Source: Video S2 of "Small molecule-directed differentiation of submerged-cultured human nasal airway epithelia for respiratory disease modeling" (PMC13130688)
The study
The authors grow human nasal epithelial cells from nasal brushings, differentiate them either submerged on plastic or at an air-liquid interface (ALI) on transwell inserts, and compare the two cultures, including cells from people with primary ciliary dyskinesia (PCD).

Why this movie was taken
It is part of the high-speed recordings used to measure ciliary beat frequency. It most likely shows an ALI culture from a healthy donor; the file number could also fit Video S4, an ALI culture from a PCD donor with DNAH5 mutations. Single greyscale panel, apparently bright-field, so no colour reports a marker. 40x objective, 37°C, at least 200 frames per second. The printed clock runs from 0 to 2.517 s; about half of the 512 frames are distinct. Scale bar 50 µm.

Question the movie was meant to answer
Is there ciliary movement in this culture, and if so, where in the field and how fast or regular is it?

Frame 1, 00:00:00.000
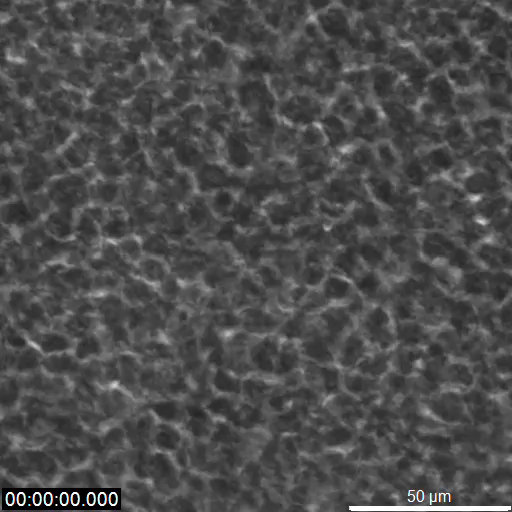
The nasal epithelial cells form a confluent, tightly packed sheet, with dark rounded profiles roughly 6–10 µm across separated by bright, net-like borders, about the size expected for the apical faces of differentiated airway cells. In a mature airway culture, multiciliated cells sit among secretory cells, with basal stem cells underneath. Each multiciliated cell carries a couple of hundred motile cilia, where dynein arms, powered by ATP, slide neighbouring microtubule doublets past one another and so bend the shaft. Repeated at roughly 5–15 beats per second at body temperature and coordinated between cells, this bending moves mucus.

The recording asks whether that motor works here. DNAH5 is a heavy chain of the outer dynein arm, and its loss usually leaves cilia immotile or barely twitching, so a healthy culture and a DNAH5-mutant one could look alike in a still and differ only in time.

At this moment the sheet looks continuous, with no gaps or obvious shed cells. Individual cilia are not resolved; the short bright streaks and hazy patches over some cells could be ciliary tufts, mucus or refraction at cell edges. Cell identity and beating therefore remain open, and rhythmic local flicker in the coming frames would be the evidence for active cilia.

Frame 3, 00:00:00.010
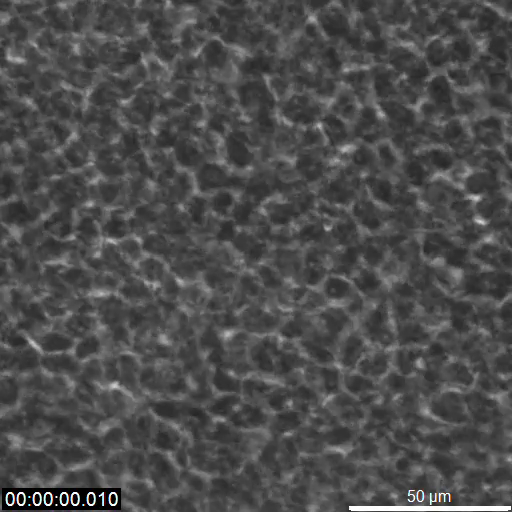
The epithelial sheet itself stays put over these 10 ms: the larger dark profiles and the brightest patches keep their places, so neither the cells nor the culture as a whole has moved. What changes is fine texture within that fixed mosaic. Small light and dark features are redrawn over and between many cells, by about the same amount in each of the two 5 ms steps, and a bright dot becomes clear inside one dark, rounded profile right of centre.

Beating cilia could do this. At about 10 beats per second, 10 ms is only a tenth of a cycle, yet a 6–7 µm cilium could swing its tip a micrometre or two, shifting how the tuft refracts light while the cell body stays still. A steady, two-step change suits continuous motion, but it appears almost everywhere at once, which video compression could add to. One partial change cannot show rhythm, so beating remains possible but unproven; a return of the same local pattern after roughly 70–200 ms would support it.

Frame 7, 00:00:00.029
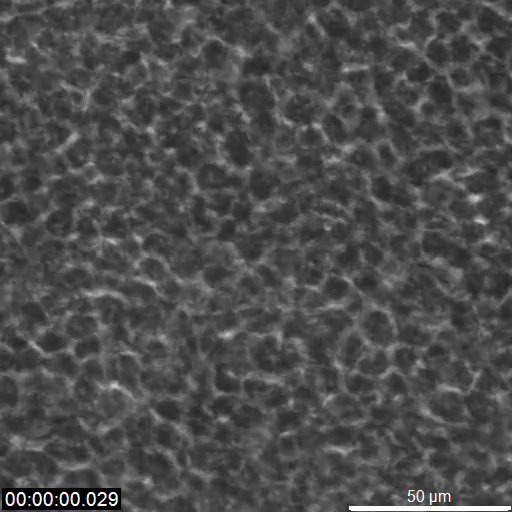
Something above the cell bodies is probably moving, most likely ciliary tufts, while the epithelial sheet stays anchored. In the lower left, a bright streak lengthens over about 15 ms into a curved line roughly 13 µm long, and a second streak brightens beside it. A nearby dark profile, elongated to about 15 µm, becomes a rounded one of about 8 µm, yet the oval cell and bright ridge close by hold their positions. An epithelial cell cannot remodel its outline this fast, so the changing contours are probably light refracted by cilia or the fluid they displace. The arc is longer than a single 6–7 µm cilium, so it would have to come from a group of cilia or neighbouring tufts.

The change is gradual and field-wide, not confined to this corner: by now the shifting part of the texture tends towards the inverse of its starting pattern, with places that were bright now dim. Compression would not be expected to invert a pattern smoothly, whereas tufts part-way through a swing could. The bright dot right of centre has faded, so it was probably not a fixed structure. Nothing has yet clearly repeated, so frequency and regularity remain unknown, as does the donor type.

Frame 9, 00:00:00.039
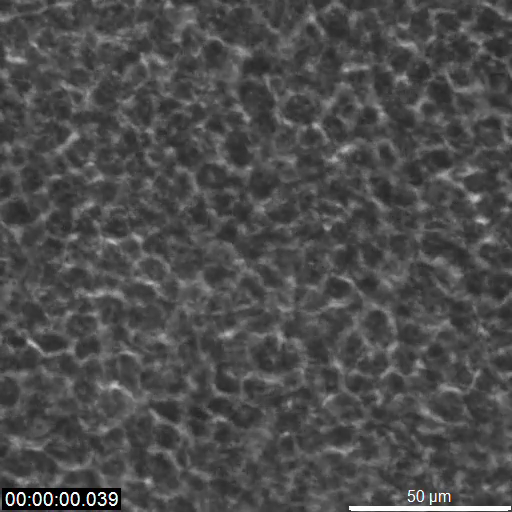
The sheet stays anchored while something at its apical surface keeps shifting, which again fits ciliary tufts moving above stationary cell bodies. The oval cells and bright ridges below the centre hold their places. Elsewhere, a pair of rounded profiles near the upper right edge loses its crisp outlines, and an oblique streak about 8 µm long brightens right of centre, above the midline. The lower-left arc becomes fainter and more broken, as a passing tuft or the fluid it displaces would allow, although focus or compression could contribute.

Both 5 ms steps bring new texture, so the tufts are not pausing. The drift away from the starting pattern has also stopped: the moving texture is now less opposed to its first state than it was 10 ms ago, which would be expected if many tufts have begun to swing back. New information every 5 ms would sample a 15 Hz beat about 13 times per cycle, enough to follow each stroke. No pattern has clearly returned, so rhythm and frequency remain unknown.

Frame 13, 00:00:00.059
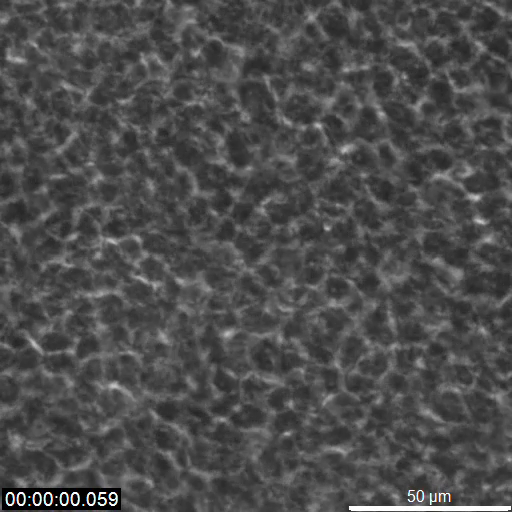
The cilia now show their first complete cycle while the sheet stays anchored. Below and right of centre, an oval profile about 9 by 12 µm that was closed at 0.029–0.039 s opens again by 0.049–0.059 s, leaving the roughly vertical streak it showed at 0.000–0.010 s. A return after about 50 ms, near 20 beats per second, is what a tuft swinging out and back over a fixed cell would give. The same turn runs weakly through the whole field, whose moving texture is most like its starting state at about 0.049–0.054 s, so many tufts probably beat within a similar range of rates. In the lower left, a short oblique streak sharpens above a dark profile, while the brightest ridge barely moves.

The oval's opening shows that at least part of this rim comes from the moving apical layer, not a cell border. The steadier ridge may be a cell edge or mucus. A smooth reversal is hard to produce by a shift of the culture, a focus change or compression, but one cycle cannot show regularity. About 20 Hz slightly exceeds the 5–17 Hz reported for nasal ALI cultures at 37°C (PMC12193728), and beating this fast already counts against DNAH5 loss.

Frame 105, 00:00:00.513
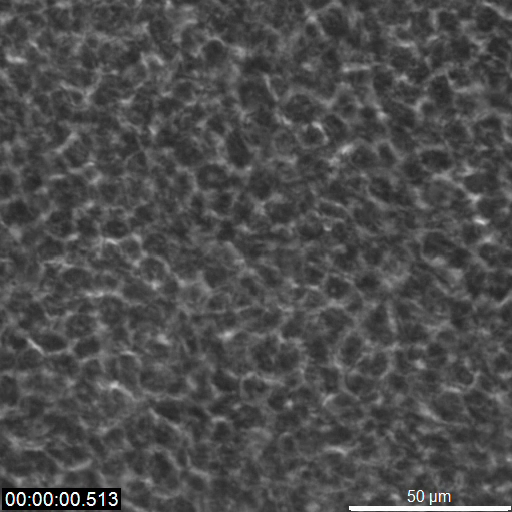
The apical layer is still beating half a second later, and one site left of centre, just below the midline, shows two neighbouring tufts keeping different time. A rounded profile about 9 µm across carries a bright spot on its lower rim, and an oblique streak beside it is strongest at about 0.479–0.493 s while the rim stays visible. By 0.513 s the spot and rim look most like they did about 44 ms earlier, near 22 beats per second, whereas the texture on the other flank of the streak took about 64 ms to return, near 16 per second. The streak lies where the two meet, so it probably mixes light from two tufts on adjacent anchored cells.

The steadier ridges sit where they did at 0.059 s, and I see no debris or mucus crossing the field, so cilia could beat here without visible transport. Single returns do not establish regularity. Sustained beating at either rate would favour a healthy donor, since DNAH5 loss usually leaves cilia nearly still.

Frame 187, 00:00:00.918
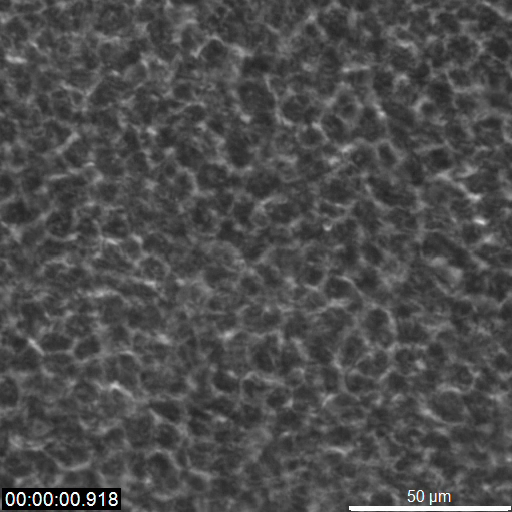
The cilia are still beating at much the same rates 0.4 s later, above a sheet that has not rearranged. The left-of-centre site repeats its sequence: a thin oblique streak at 0.859 s shortens and brightens beside the rounded rim by about 0.874–0.888 s, then weakens, and a thin streak is back by about 0.908–0.918 s. The rim's pattern again returns after about 44 ms and its neighbour's after about 59 ms, so the two tufts differ in rate, near 22 and 17 beats per second, as they did half a second ago. Repeats that keep the same local difference make compression a poor explanation. They fit separate cells, each driving its own cilia, which are not locked to one another.

The brightest lower-left ridge and a small bright spot right of centre keep their places, so these are probably cell edges or attached material. With no free particles to follow, transport cannot be judged. A second, similar stretch suggests sustained beating and favours a healthy donor, but one site cannot represent the whole field.

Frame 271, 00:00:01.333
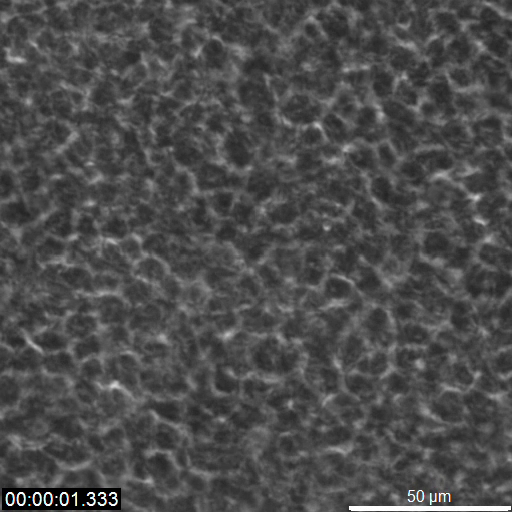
Cilia are still beating, and a second patch about 35 µm from the first shows its own rhythm. Next to the oblique bright streak in the lower left, a forked border between two dark profiles sharpens at about 1.313–1.323 s and softens by 1.333 s, when this patch looks most like it did about 44 ms earlier. That is near 22 beats per second, close to the rounded rim left of centre, which also returns after about 44 ms. Beside that rim, the tuft next to the streak is slower, returning after about 54 ms. Distant cells can therefore beat at similar rates while adjacent ones differ, so rate seems to belong to each cell more than to its neighbourhood. Similar rates in one short stretch do not show that the two patches are coupled, and two sites cannot show a travelling wave.

The fork is another part of the bright net that belongs to the moving apical layer and not to fixed cell borders. The brightest ridge still holds its place, so the sheet remains anchored. Fast beating at separate times and places makes working dynein, and a healthy donor, more likely.

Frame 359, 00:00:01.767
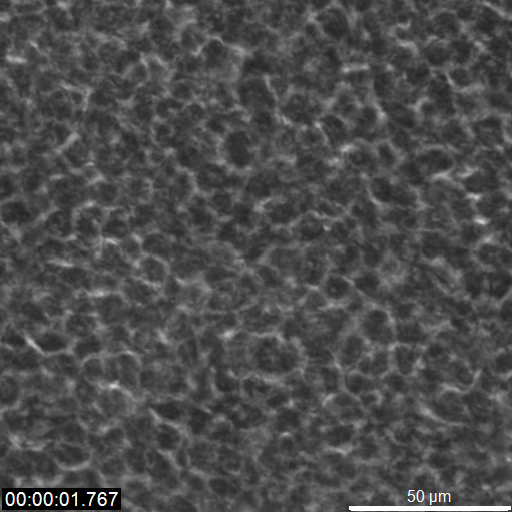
The apical layer is still beating 0.43 s later over an epithelium that has not rearranged, so the active cells appear to sustain their motion. Beside the left-of-centre rounded cell profile, the streak is bright at 1.708 s, nearly lost by 1.723–1.728 s, strong again at 1.747–1.757 s and weak at 1.767 s.

If each brightening is one beat, the interval is about 40–50 ms, or 20–25 Hz, and the rounded rim beside it again returns after about 44 ms, as it did in the earlier stretches. A tuft could also brighten on both its forward and recovery strokes, which would halve the rate, but the rim's whole pattern comes back each time, not just its brightness, so one beat per brightening is more likely.

About 45 µm away, a curved rim below the brightest ridge is clearest while the streak fades and brightens only once in the same 60 ms, so this tuft is out of step and may be slower. The ridge itself stays anchored. Persistent motion still favours a healthy donor without proving it.

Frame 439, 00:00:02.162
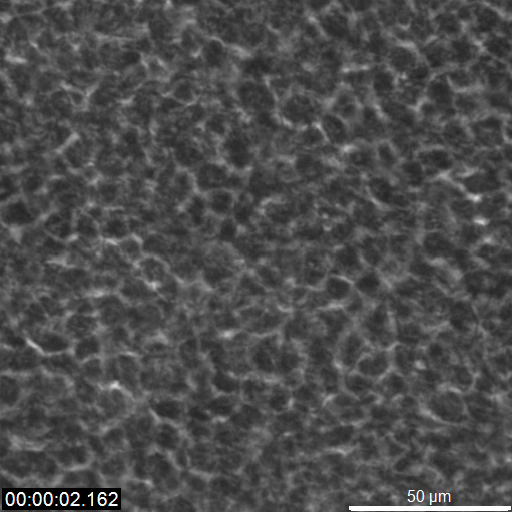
The ciliated cells are still beating 0.4 s later over an unrearranged sheet, and the left-of-centre site gives a fuller view of one stroke. The bright spot on the rounded rim is strong at 2.108–2.117 s, the oblique streak beside it takes over at about 2.127–2.137 s, and a second streak brightens across the rim by 2.147–2.152 s as the spot recovers. By 2.157–2.162 s the rim and spot resemble 2.108–2.113 s. One tuft leaning first to one side and then the other could produce this, though neighbouring tufts probably contribute to the streak.

The rim's return of about 44–50 ms again suggests 20–22 Hz, while the texture on the streak's other flank takes about 54 ms. About 55 µm away, a small ring forms at about 2.117–2.147 s and has flattened again by 2.157 s, roughly in step with the streak for this one beat; sites with slightly different rates will fall into step now and then without being coupled. The brightest ridge stays anchored. Motion lasting over 2 s suggests a steady ATP supply and working dynein, favouring a healthy donor, but net mucus transport remains untested.

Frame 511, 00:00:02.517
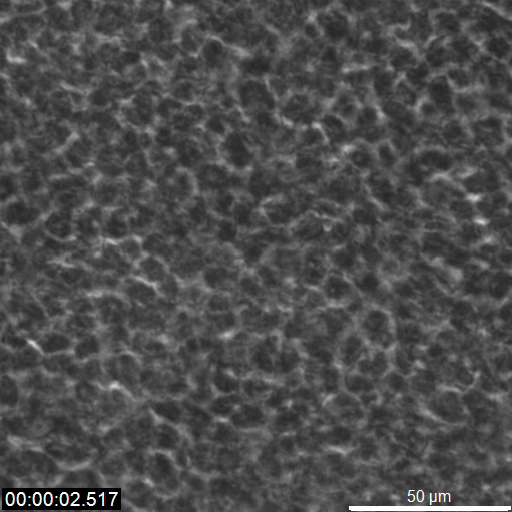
The cilia are still beating as the recording ends, over a sheet whose brightest ridge has not shifted. Left of centre, the oblique streak beside the rounded rim is strong at 2.458 s, weakens by 2.488 s while the rim becomes clearer, and is strong again at 2.508–2.517 s. About 15 µm away, a curved band, too long for one cilium, is clearest at 2.488–2.508 s and fades as that streak peaks. At the end the band's patch most resembles its state about 74 ms earlier, against about 54 ms for the streak's neighbourhood, so these nearby tufts probably beat at different rates and only pass in and out of step. That argues against one wave carrying both.

Nearer the ridge, another streak thickens from about 2.468 s, thins at 2.498–2.508 s and thickens again at 2.517 s, about 50 ms apart, and the forked border beside it also returns after about 49 ms. Across these patches, rates of roughly 14–20 Hz coexist within a few tens of micrometres.

Motion at several sites favours working outer dynein arms and a healthy donor over DNAH5 loss. Mucus transport remains unmeasured.

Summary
Multiciliated nasal cells in this sheet beat their cilia throughout the 2.517 s, while the cell bodies stay anchored: the brightest ridge stays put to about 0.1 µm. Dynein arms burn ATP to slide microtubule doublets, and the resulting bends sweep each tuft back and forth, changing how it refracts light. Between 0.000 and 0.059 s, rims and streaks were redrawn too fast for cells to change shape, and an oval rim opened, closed and reopened in about 50 ms, the first full cycle. Later stretches kept this up. The left-of-centre site holds two rhythms side by side, a rounded rim at about 21–22 Hz and an adjoining tuft at about 16 Hz, so its streak seemed to return after anything from 40 to 60 ms.

The kymograph samples an independent stretch of about 48 µm in the upper left, where the apical texture repeats from start to finish, mostly at 14–19 Hz. Flat bands between the oscillating ones confirm a stationary epithelium. Much of the apparent net of cell borders changes with the beat and is therefore probably ciliary refraction. No net transport is visible, but no tracer is present to reveal it.

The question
Yes, there is ciliary movement, and it covers nearly the whole field: about 95% of the area oscillates at more than twice the level of a still culture from the same study. That is an upper limit for ciliated area, because tufts overhang and scatter light onto their neighbours. Local rates have a median near 18 Hz, with the middle half at 16–21 Hz and most between 13 and 24 Hz; the field-wide rate and strength hold steady from start to finish. Each patch repeats clearly, but rates differ from patch to patch, and the lower and right parts run somewhat faster. The median lies just above the 5–17 Hz reported for healthy nasal ALI cultures at 37°C (PMC12193728). Persistent, field-wide beating fits the healthy donor. Outer-arm loss through DNAH5 can abolish motion (PMC13256310), and the companion recording whose file position fits Video S4 shows no beating, so that alternative is very unlikely, although the frames carry no donor label.

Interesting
First, some kymograph bands slant or form V shapes, so bright features travel along the line within a beat. They could be forward and recovery strokes, or a phase lag between cilia of one tuft. A tissue-wide metachronal wave is less likely: phase agreement halves within about 2 µm and reaches background by about 15–20 µm. Moderate confidence, since refraction also scrambles phase. Filming cilia side-on would separate these.

Second, neighbouring patches share a rate more often than chance, yet abrupt steps such as 16 to 22 Hz occur within micrometres. Each cell may set its own rate, with weak coupling through fluid. Scattered patches of up to about 200 µm² oscillate weakly; they might be secretory cells, less active cilia or areas of low contrast. Moderate confidence in the patches, low in their cause. Staining the same field for acetylated tubulin, MUC5AC and DNAH5 after filming would tell.

Third, the brightest oscillating kymograph spot, near 19 Hz, weakens early and near frames 384–448, although the field as a whole does not. Stroke amplitude could drift there, but overlap with an adjoining tuft near 16 Hz would also make it wax and wane. About ten images per beat make undersampling an unlikely cause. Low confidence. Longer recordings would separate these, and tracer beads would test whether beating drives flow.

